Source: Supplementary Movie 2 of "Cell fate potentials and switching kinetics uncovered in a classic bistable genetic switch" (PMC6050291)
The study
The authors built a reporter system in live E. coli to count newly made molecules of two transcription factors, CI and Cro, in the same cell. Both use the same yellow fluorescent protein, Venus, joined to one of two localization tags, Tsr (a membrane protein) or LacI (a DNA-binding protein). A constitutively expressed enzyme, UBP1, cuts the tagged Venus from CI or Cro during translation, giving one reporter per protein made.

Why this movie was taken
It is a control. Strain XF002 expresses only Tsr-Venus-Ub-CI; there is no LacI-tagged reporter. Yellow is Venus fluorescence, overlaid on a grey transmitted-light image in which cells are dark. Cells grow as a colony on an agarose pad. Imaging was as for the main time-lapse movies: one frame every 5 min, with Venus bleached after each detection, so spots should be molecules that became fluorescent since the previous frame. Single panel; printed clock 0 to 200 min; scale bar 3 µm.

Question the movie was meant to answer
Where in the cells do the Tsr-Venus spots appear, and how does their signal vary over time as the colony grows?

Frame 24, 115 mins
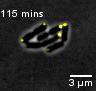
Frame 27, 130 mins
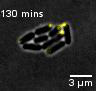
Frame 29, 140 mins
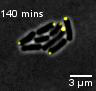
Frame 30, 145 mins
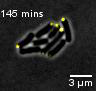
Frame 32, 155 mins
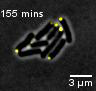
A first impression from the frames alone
At division the signal follows the inherited pole, not the shared cytoplasm. Seen: in each of these four divisions the daughter inheriting the bright pole stays bright, while the other is dark or faint in the next frames. Established: daughters share mRNA, CI and promoter state until the septum closes, and Venus matures over minutes. Inference: if every spot were only newly matured Venus from a bright mother, both daughters should usually keep some signal for a few frames. One-sided inheritance suggests that part of the lasting pole signal is unbleached or slowly bleaching carry-over, that Tsr-Venus without a mature cluster is spread too thinly to see, or both. Other poles fade almost completely within 5 min (85-90, 140-145 min), so bleaching is not simply failing everywhere. This matters because the reporter is meant to count new molecules per cell.

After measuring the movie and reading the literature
Daughter inheriting the bright pole stays bright
In 5 of 6 scored divisions of bacteria with one glowing pole, the spot stayed with the daughter that inherited that pole while the sister was dark or faint at first; in the sixth the sister lit up within 5 minutes, and the cause was not tested.

First, what could not be tested. The movie has no image after the bleach pulse, no raw intensities and no cluster marker, so why a sister is dark remains inference.

What is seen: a membrane protein gathered at one end of a rod-shaped cell goes with that end at division. In 4 of 4 named divisions the daughter with the bright pole stays bright while its sister is dark or faint. Scoring every division of a mother with one bright pole that I could follow gives 5 of 6, all from one founder cell; one of these was scored by eye. Four of six sisters had no clear spot for 10 min or more, the longest about 45 min at its outer pole. Two of six were lit within 5 min, one faintly (392), one strongly (131 to 1600, at the new septal pole), and that one stayed bright. Movie 4 gave 1 of 2 by eye.

The reader argued that shared cytoplasm should keep both daughters lit if every spot were new. That step is weakened: in 4 of 4 named mothers the far pole was dark or near-dark for about 25-35 min before division, while still sharing cytoplasm with the bright end. Division reveals an existing imbalance. Capture of new Tsr by an existing cluster would produce it; so could bursty, low production or hidden weak signal. The rapid lighting of one sister counts against capture as a full account.

Carry-over is open. Modest poles fell to 0-0.32 of their previous displayed value in five steps, so little survives there. The oldest pole never fell below 0.57 and did not drop after the first frame; a Movie 4 pole faded gradually, while Movie 5 poles went both ways. The LacI movie also declines early. I did not count sisters in the LacI movie, and some of its cells lack spots, so it is weak support only. Diffuse signal cannot be judged because cell bodies are clipped to near-black.

The source text, Figs 1 and 3 and Supplementary Figs 2 and 7 contain no sister comparison; a reviewer asked and the authors deferred it. Supplementary Figs 1 and 4 were not opened as images. The nearest paper, PMC5957405, already shows the bright Tsr-Venus pole recovering faster and bleaching more slowly; PMC2691949 gives the nucleation model.

What remains is a small count in a known system, and an untested concern that the Tsr tag may bias counts between sisters.

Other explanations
(a) Unbleached carry-over: about 15% as main cause, about 40% as contributor. For: oldest pole 3148 to 3140 between 0 and 5 min, never below 0.57 of its previous value; pole E never below 0.66; a Movie 4 pole declines over several frames (7130, 5148, 5024, 3377); old poles bleach slowly in PMC5957405 (30% lost in 5 s, 80% at young poles). Against: five steps at modest poles fell to 0-0.32, capping carry-over there in displayed units only; E rose from 131 to 1600. Mixed: Movie 5 poles read 4487 to 3069 and 2338 to 3007 in their first step. Whether the first frames precede bleaching is not stated. The post-bleach test cannot be run.

(b) Daughters really differ in CI production, or bursts are rare: about 12%. Counts per 5 min are low in XF224 (Fig. 3). The equal whole-cell intensity of the two tags (Fig. 1d) is a population average and does not exclude this. Movie 3 looks more two-sided by eye, but some of its cells also lack spots (for example the far-right cell at 120 min), so it is weak evidence.

(c) Focus, tilt or display threshold: about 8% as sole cause, likely as amplifier. Poles B, C and D dip together at 100 min, and the near-black floor hides weak signal.

(d) Selection of cases: partly true; scoring all mothers with one bright pole lowers 4 of 4 to 5 of 6.

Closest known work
Nearest: PMC5957405 (opened): Tsr-Venus in E. coli, bleaching and recovery. Same: bright (old) pole is stable, recovers faster and bleaches more slowly; dim pole leaks. Differs: no sister-by-sister score over repeated 5-min bleaching in the passages read. Left as new: only that small count in this reporter, and its possible effect on lineage counts, untested.

PMC2691949 (opened by keyword): receptors diffuse to an existing cluster or start a new one; considers a daughter that begins without a large cluster. Same mechanism; PALM of Tar, CheW and CheY.

PMC6202326 (opened by keyword): receptor clusters tracked for about nine generations; new polar clusters form at new poles, as in our exception. No reporter counting.

Ping et al., Tsr-GFP accumulates at poles with time: seen only as a citation in PMC5957405, not opened.

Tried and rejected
Diffuse signal in dark daughters: uninformative, bodies are clipped to near-black in both daughters. Automatic pole tracking in Movie 1: lost the poles, not used. First-frame drop as a bleaching test: LacI Movie 3 also declines at first (11035, 8117, 7479, 5487), so not specific to Tsr poles. 'Bright pole is always the oldest': rejected, E arose at a septal pole. Earlier wording that the left cell at about 120-130 min breaks the rule: withdrawn, because its mother already had a spot at each end. LacI movie as a strong control: withdrawn, no sister count was made and some cells there lack spots.

